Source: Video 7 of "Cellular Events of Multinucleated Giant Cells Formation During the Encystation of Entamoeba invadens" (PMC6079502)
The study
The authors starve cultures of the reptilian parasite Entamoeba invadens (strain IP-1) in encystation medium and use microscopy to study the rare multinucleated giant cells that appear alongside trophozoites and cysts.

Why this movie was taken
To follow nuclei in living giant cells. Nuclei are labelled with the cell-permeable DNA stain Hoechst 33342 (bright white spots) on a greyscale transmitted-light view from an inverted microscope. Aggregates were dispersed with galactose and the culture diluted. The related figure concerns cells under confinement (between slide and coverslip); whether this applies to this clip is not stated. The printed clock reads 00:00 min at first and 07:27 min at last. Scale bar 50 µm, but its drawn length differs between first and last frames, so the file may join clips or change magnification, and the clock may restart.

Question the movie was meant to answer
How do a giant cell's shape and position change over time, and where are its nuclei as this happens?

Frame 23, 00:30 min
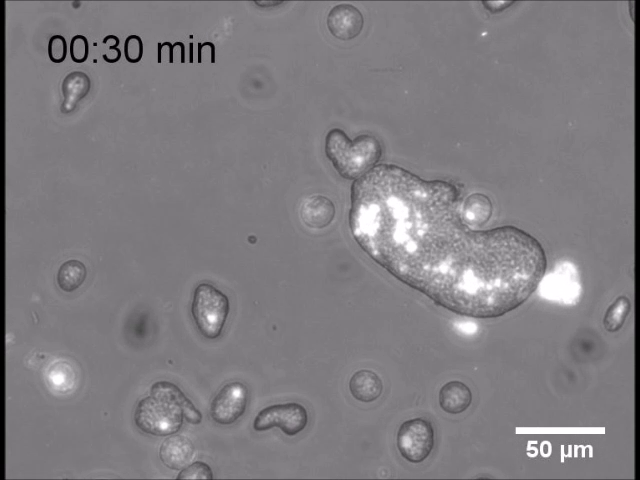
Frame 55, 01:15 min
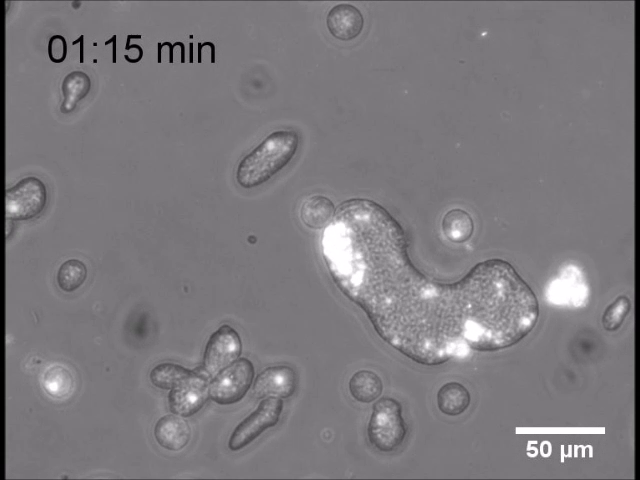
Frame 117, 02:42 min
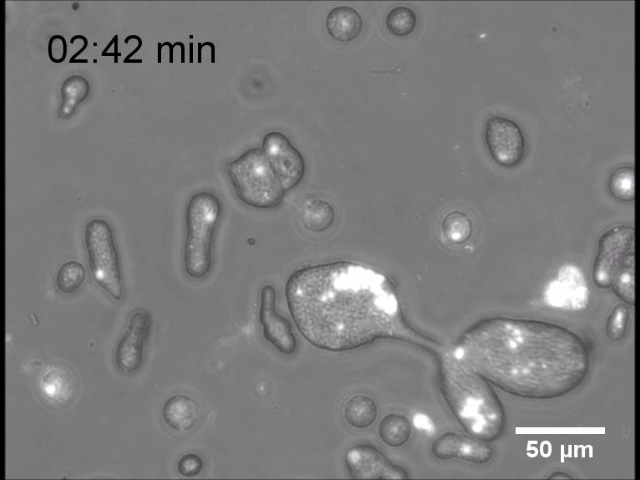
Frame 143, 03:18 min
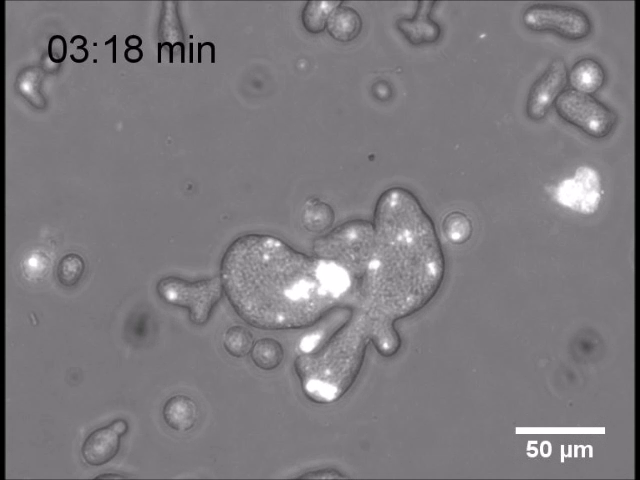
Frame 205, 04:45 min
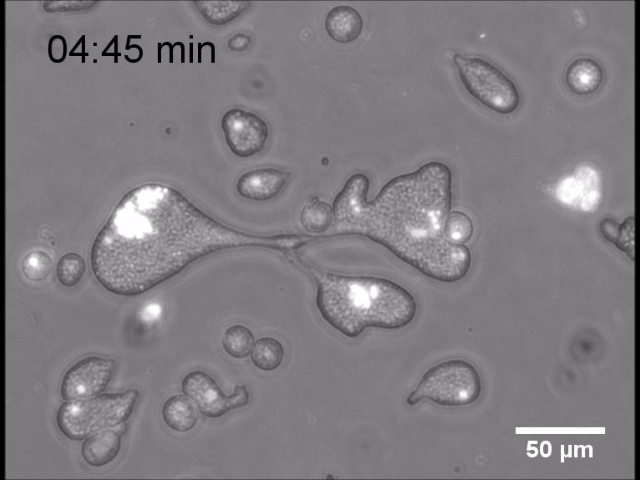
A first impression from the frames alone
A nearly complete fission reverses within about half a minute, then restarts in three directions. Seen: the thread, about 25 µm long at 02:42, shortens to a stub by 03:06, the halves abut by 03:18, and they pull apart again as three parts by 03:30-03:48. Shortening precedes the disturbance of loose cells at 03:09-03:12, so that surge did not start it. Known: E. histolytica divisions can abort with bridge contraction (PMC2659751). Inferred: a thread only micrometres wide is not a commitment point in these giants; loss of opposing traction or active bridge contraction could each reverse it.

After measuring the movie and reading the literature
A splitting giant amoeba comes back together
One giant amoeba that had almost pulled itself in two, with only a thin thread left, had one half spring back against the other within half a minute before pulling apart again, a setback that the authors' own Figure 5A already shows in another cell.

Nothing in this movie measures force or membrane continuity, so the cause of the reversal and whether the bridge stayed open are untested.

The event itself is real, in one giant. It had pulled itself into a large half and a forked half, joined by a thread roughly 30 um long. The distance between landmark nuclei held at 75-76 um until 02:39, then fell to 65 um at 02:42, 48 um at 02:51 and 19 um at 03:09, when the halves lay against each other. By 03:30-03:48 they were pulling apart again. Of seven main bridges followed across this file and movies 4 and 5, this is the only one that reversed; six broke. Two pairs of side lobes also rejoined, a looser match.

Flow did not start it: static cysts moved by no more than a pixel at onset. A small jolt at 02:48-02:51 may have helped a second step, and the large surge came after contact.

The first reading needs corrections. Shortening had begun by 02:42, contact came at about 03:09, the three lobes of the second split already existed, and a separate trophozoite sits in the notch and hub between about 03:03 and 03:48. No nucleus was seen to cross and a seam remained, so the halves came into contact; re-fusion is not shown.

The forked half did the moving: its hub travelled about 78 um while the large half's nuclear mass shifted about 14 um the other way. I first took this for crawling back. A further test spoke against that. The outer edge and the hub jumped inward together by about 30 pixels within 6 s. The first step ran at 4.6 um/s, against a published confined crawling speed of 0.66 um/s, and a new front rose clearly only from 02:57. A sudden loss of grip followed by recoil fits best, at about even odds; active bridge contraction would look much the same. That the thin thread was not a point of no return holds for this giant.

The finding is largely known. Figure 5A of the source paper shows daughters that came back and re-joined when the bridge was not severed, while Figure 4C uses this clip and skips the reversal. In E. histolytica 8 of 40 divisions ended by bridge contraction and fusion. What is left as new is the timing, the sudden jump of one half and the prompt second attempt, from one cell.

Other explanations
Active contraction of the bridge, strong enough to pull the fork off its grip (about 0.25). For: fast onset; E. histolytica bridges are described as contracting. Against: the large half is not drawn in, though firmer anchorage would allow that. Not separable from recoil here.
The fork crawled back by reversing its front (about 0.15 as the main cause). This was my first choice and the added test went against it: too fast for published crawling, and the upper front rises clearly only from 02:57, after about 30 um of approach. It may drive the last part.
Outside flow (about 0.05). Against: static cysts at onset. For: the 02:48-02:51 jolt may add to the second step.
Bridge already sealed (about 0.05). For: no nucleus crosses, a seam remains. Against: a continuous thread is visible to about 03:00.
Helper trophozoite started it (under 0.05): it reaches the notch about 20 s after onset.

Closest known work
Nearest: PMC6079502 (source, opened), Fig. 5A: same species and cell type, daughters return and re-join. Left as new: the timing, that one half does the moving, the sudden joint jump, and the second attempt, all from one cell.
PMC2659751 (opened): E. histolytica, 8 of 40 divisions not completed; bridge contracted and halves fused. Differs: ordinary-sized cells, another species, no renewed split in the passages read.
PMC5735089 (opened): Dictyostelium without adhesion forms a thread, fails to sever it and fuses in 55 of 55 cells; reviews traction-mediated cytofission. Differs: other organism, mitotic cells.
PMC10543420 (opened): review of Entamoeba giants; no reversal in the passages read.
PMC6562445 (abstract only): helper cells in Dictyostelium.

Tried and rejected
Went against my reading: crawling back as the main cause, after the edge and speed test; 6 of 7 followed bridges broke, so reversal is the exception in these movies; a jolt coincides with the second large step.
Failed measurements: areas of the two halves to look for cytoplasm flow, mask leaked; automatic thread length and width, mask too loose; the outer edge at 02:42, mask failed on that frame, so 02:39 and 02:45 are compared; tracking of the loose cyst pair and debris switched targets when they moved far and is not used.
Splice or repeated frames as the cause: distinct images advance regularly.
Tests that could not be run: cytoplasmic dye or membrane label for an open bridge; adhesion, actin or myosin imaging; cutting the bridge or detaching one half.

